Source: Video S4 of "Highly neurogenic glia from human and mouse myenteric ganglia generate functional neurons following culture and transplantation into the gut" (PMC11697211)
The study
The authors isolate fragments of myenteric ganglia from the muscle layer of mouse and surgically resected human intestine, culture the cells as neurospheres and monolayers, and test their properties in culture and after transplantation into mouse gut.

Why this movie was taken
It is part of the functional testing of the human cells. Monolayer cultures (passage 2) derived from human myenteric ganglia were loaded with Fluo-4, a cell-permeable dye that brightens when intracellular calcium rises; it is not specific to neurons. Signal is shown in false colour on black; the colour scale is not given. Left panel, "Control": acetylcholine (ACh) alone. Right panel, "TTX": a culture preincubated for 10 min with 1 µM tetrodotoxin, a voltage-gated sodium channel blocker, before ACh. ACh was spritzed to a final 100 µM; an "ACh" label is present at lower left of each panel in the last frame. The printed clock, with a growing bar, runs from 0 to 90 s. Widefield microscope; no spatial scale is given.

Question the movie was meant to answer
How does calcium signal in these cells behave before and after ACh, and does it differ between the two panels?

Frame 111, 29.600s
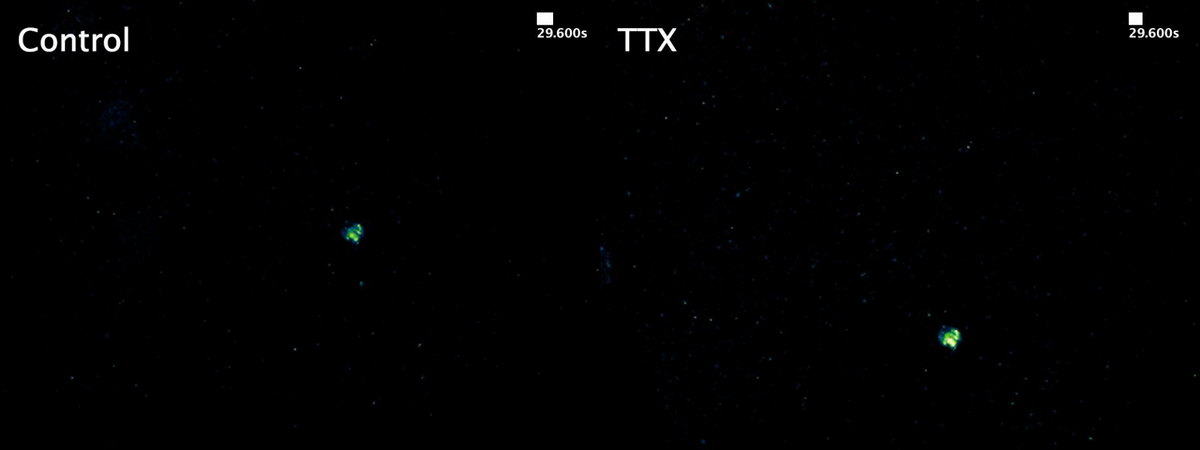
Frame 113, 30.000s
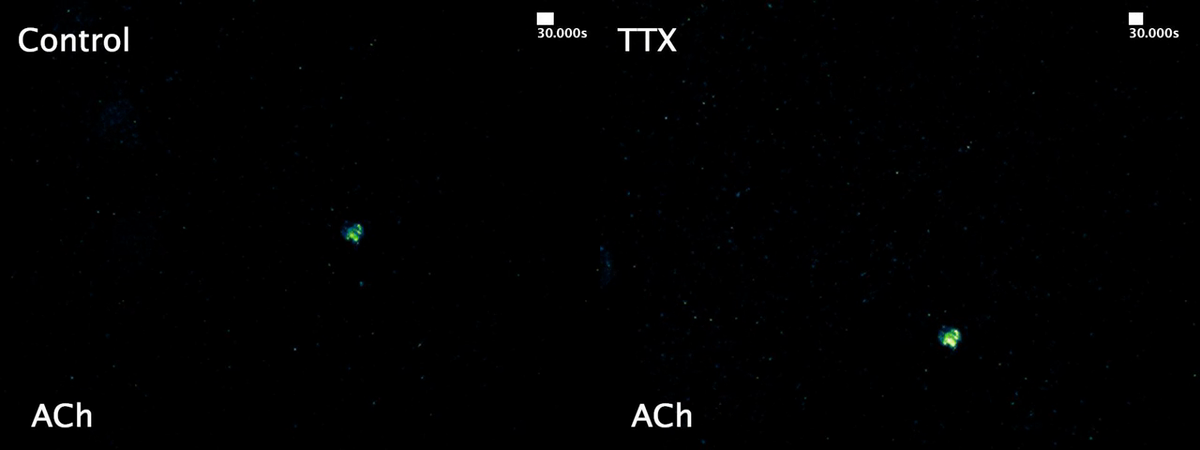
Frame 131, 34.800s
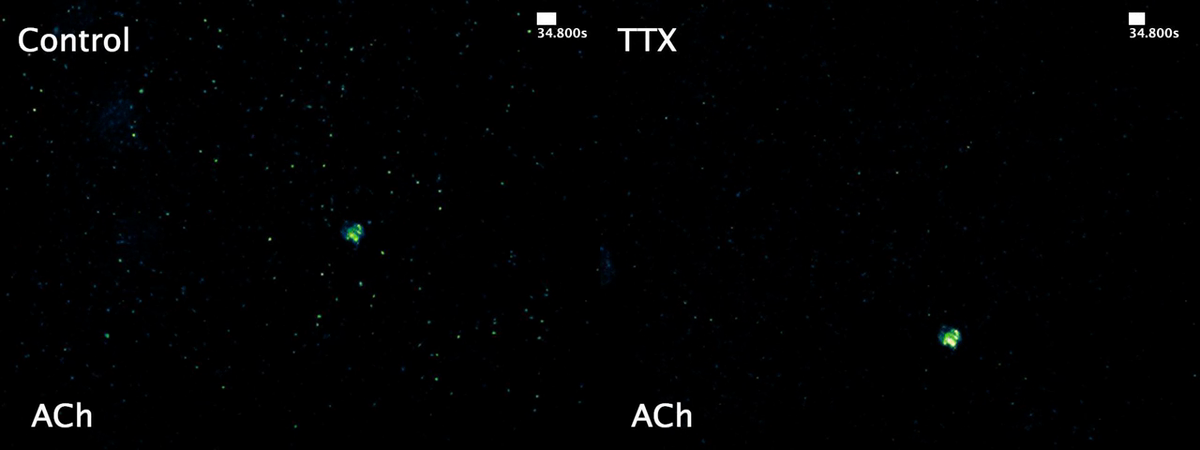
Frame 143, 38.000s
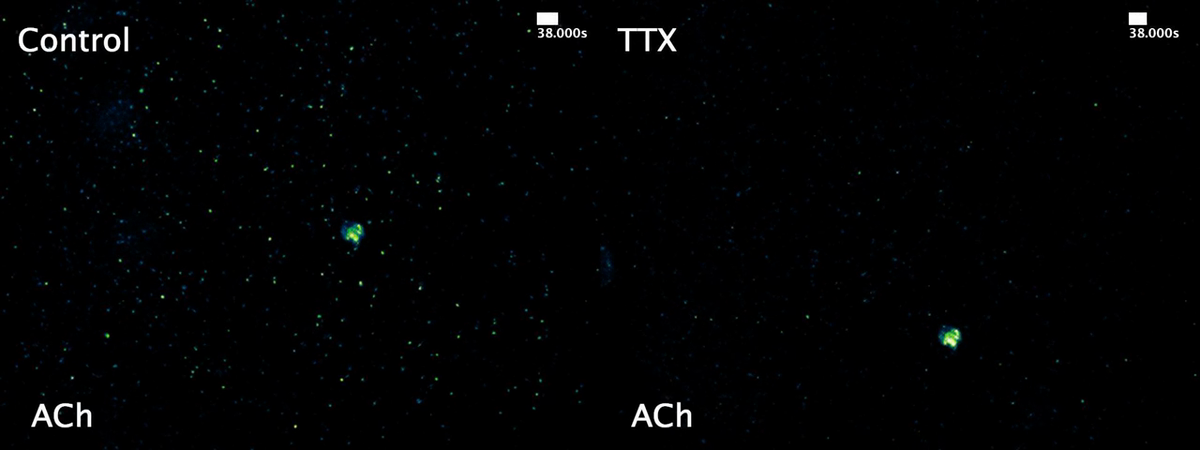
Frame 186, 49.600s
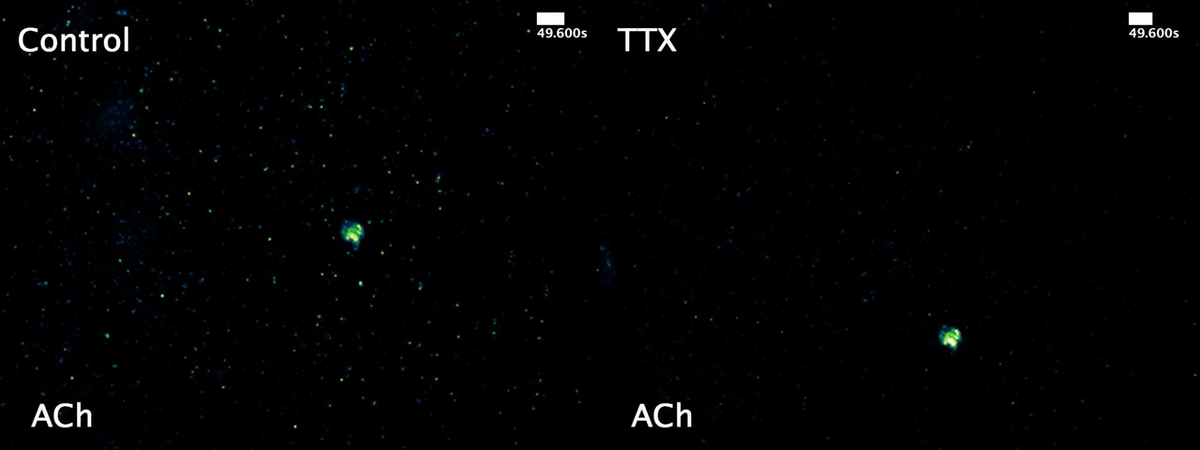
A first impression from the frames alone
Widespread, long ACh response in the control almost disappears in the same cells with TTX. Seen: control cells light across the culture from about 33-34 s and most stay raised beyond 49.6 s. With TTX only about a dozen cells rise, briefly, mostly at 35-42 s. Of about 170 control responders located in the TTX panel, about 11 clearly rise. Established: 100 µM ACh can raise calcium through nicotinic channels or muscarinic store release without sodium spikes. Inference: in these passaged human cells the sodium spike seems to be the main amplifier, which is a mature neuron-like property. The loss of most of the signal is surprising at a dose that should also engage spike-independent routes. Unknown recording order leaves desensitisation as a rival.

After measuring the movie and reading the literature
Sodium-channel blocker nearly erases acetylcholine response, same field
In one field of cultured human gut cells, 321 cells brighten strongly and for tens of seconds after acetylcholine, but only 22 of those 321 do so comparably in the film with a sodium-channel blocker; the paper already reports this loss, and the movie alone cannot tell how much is due to the blocker and how much to a probable earlier acetylcholine dose.

The experiments that would identify the cause cannot be run on this movie: a second acetylcholine pulse without tetrodotoxin, naive tetrodotoxin dishes, or tetrodotoxin alone. What can be tested is whether the same cells fail to respond, and they do.

One simple shift lays the TTX panel over the control panel, with a correlation peak six times its nearest competitor, and local tiles agree. Of 678 matched sites, 421 brighten after acetylcholine in control and none before it. Half-rise falls at 35 s, and the 321 strongest stay above half-peak for a median 37 s. In TTX, 22 of those 321 rise comparably, and the mean sustained rise is 1.3% of control. The remaining events are roughly 5 s blips, clustered at 35-42 s, which suggests that acetylcholine arrived. The TTX panel is displayed brighter, so scaling is not the cause.

This is the paper's own result: Fig 7A-C and text give 35.5% responders with acetylcholine and 2.1% with TTX. It is not a discovery.

One feature was missed. Before acetylcholine, 27 of the 321 TTX sites already exceed the threshold that only 22 exceed afterwards, so much of what looks like a residual response is ongoing activity. A peak-finder counts 39 pre-acetylcholine transients in TTX and none in control; with the control threshold halved to allow for its dimmer display, 8 control sites qualify. The transients become rare late (13 in 45-90 s). TTX-resistant transients are known in mouse enteric neurons, and a few are visible, undiscussed, in the paper's heatmap.

The mechanism is unsettled. The passages I read do not state that the panels share a field, or give order or washing. Clump brightness and image similarity lean towards control first; I say about 70%. If so, the TTX trial was a second 100 uM dose, with desensitisation or leftover drug mixed in. Evidence against a lingering after-effect: TTX baseline does not convincingly follow control-end calcium, and cells that oscillate late in control are enriched both before (31 of 39) and after (24 of 30) acetylcholine in TTX, as a stable excitable subset would be.

My judgement: TTX block probably contributes (75%); prior exposure may (40%). 'Mature neuron-like amplification' is untested, since Fluo-4 is non-specific and no marker identifies these cells. All counts come from one field; no other movie has TTX or human cells. Some related cells respond to acetylcholine but not nicotine, so spike-independent routes remain plausible.

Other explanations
1. Sodium spikes as the main amplifier, near-complete explanation (paper and first reader): about 50%. For: size of the loss (22 of 321 remain), slow transients preserved, paper's 35.5% against 2.1%. Against: no TTX-free second pulse is described; 100 uM ACh should also engage spike-independent routes. 
2. Desensitisation, depletion or residual ACh as main cause: about 30%. For: same field, probable order, TTX baseline more active than control baseline. Against: 10 min gap, washing not described, oscillator enrichment is equally explained by a stable subset. 
3. Network variant of 1 (TTX blocks spikes of cells that drive the rest): about 15%; no wave in control, which does not discriminate. 
4. Failed or weaker ACh delivery in TTX: about 10%; the event cluster argues against total failure, not against a lower dose. 
5. Display scaling, focus, dye loss or death as main cause: <5%; brighter baseline and live transients argue against. 
Untested by any of these: whether responders are neurons. Fluo-4 is not cell-specific and no marker is shown in this field. The probabilities overlap (3 is part of 1).

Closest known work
Nearest: PMC11697211 (source, opened): same movie, same loss, same conclusion. Left over: that the panels are one field, and the per-cell pairing. 
PMC10291272 (opened): cells from enteric neurospheres; some respond to ACh without responding to nicotine, so spike-independent routes are plausible in related cells; no TTX hit in the passages returned. 
PMC8365335 (opened): mouse cholinergic myenteric neurons; TTX cuts spontaneous calcium-transient frequency by 61% with amplitude unchanged, TTX plus lidocaine by 96%; TTX-resistant transients are therefore already known. Differs: intact mouse tissue, GCaMP. 
PMC11144385 (opened): TTX abolishes action potentials in mouse neurosphere-derived enteric neurons; patch clamp. 
PMC11363105 (abstract only): TTX-resistant spontaneous calcium activity in enteric neurons. 
PMC10048809, PMC4639702, PMC6721585 (searched inside): no relevant TTX-ACh result.

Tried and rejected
Different fields: rejected by registration. Lower display gain, drift or dye loss as cause: rejected. Spreading ACh front: onset correlates only -0.14 and 0.11 with x and y. TTX baseline as carry-over of control-end calcium: rho 0.27 raw, 0.11 adjusted, 0.03 at TTX end; not supported. Pre-ACh TTX activity as a specific after-effect of the first dose: not supported, because post-ACh TTX events show the same enrichment for oscillators. Debris as an order clock: consistent with control first but weak. Debris drifting as the source of the six largest pre-ACh events: rejected by strips.

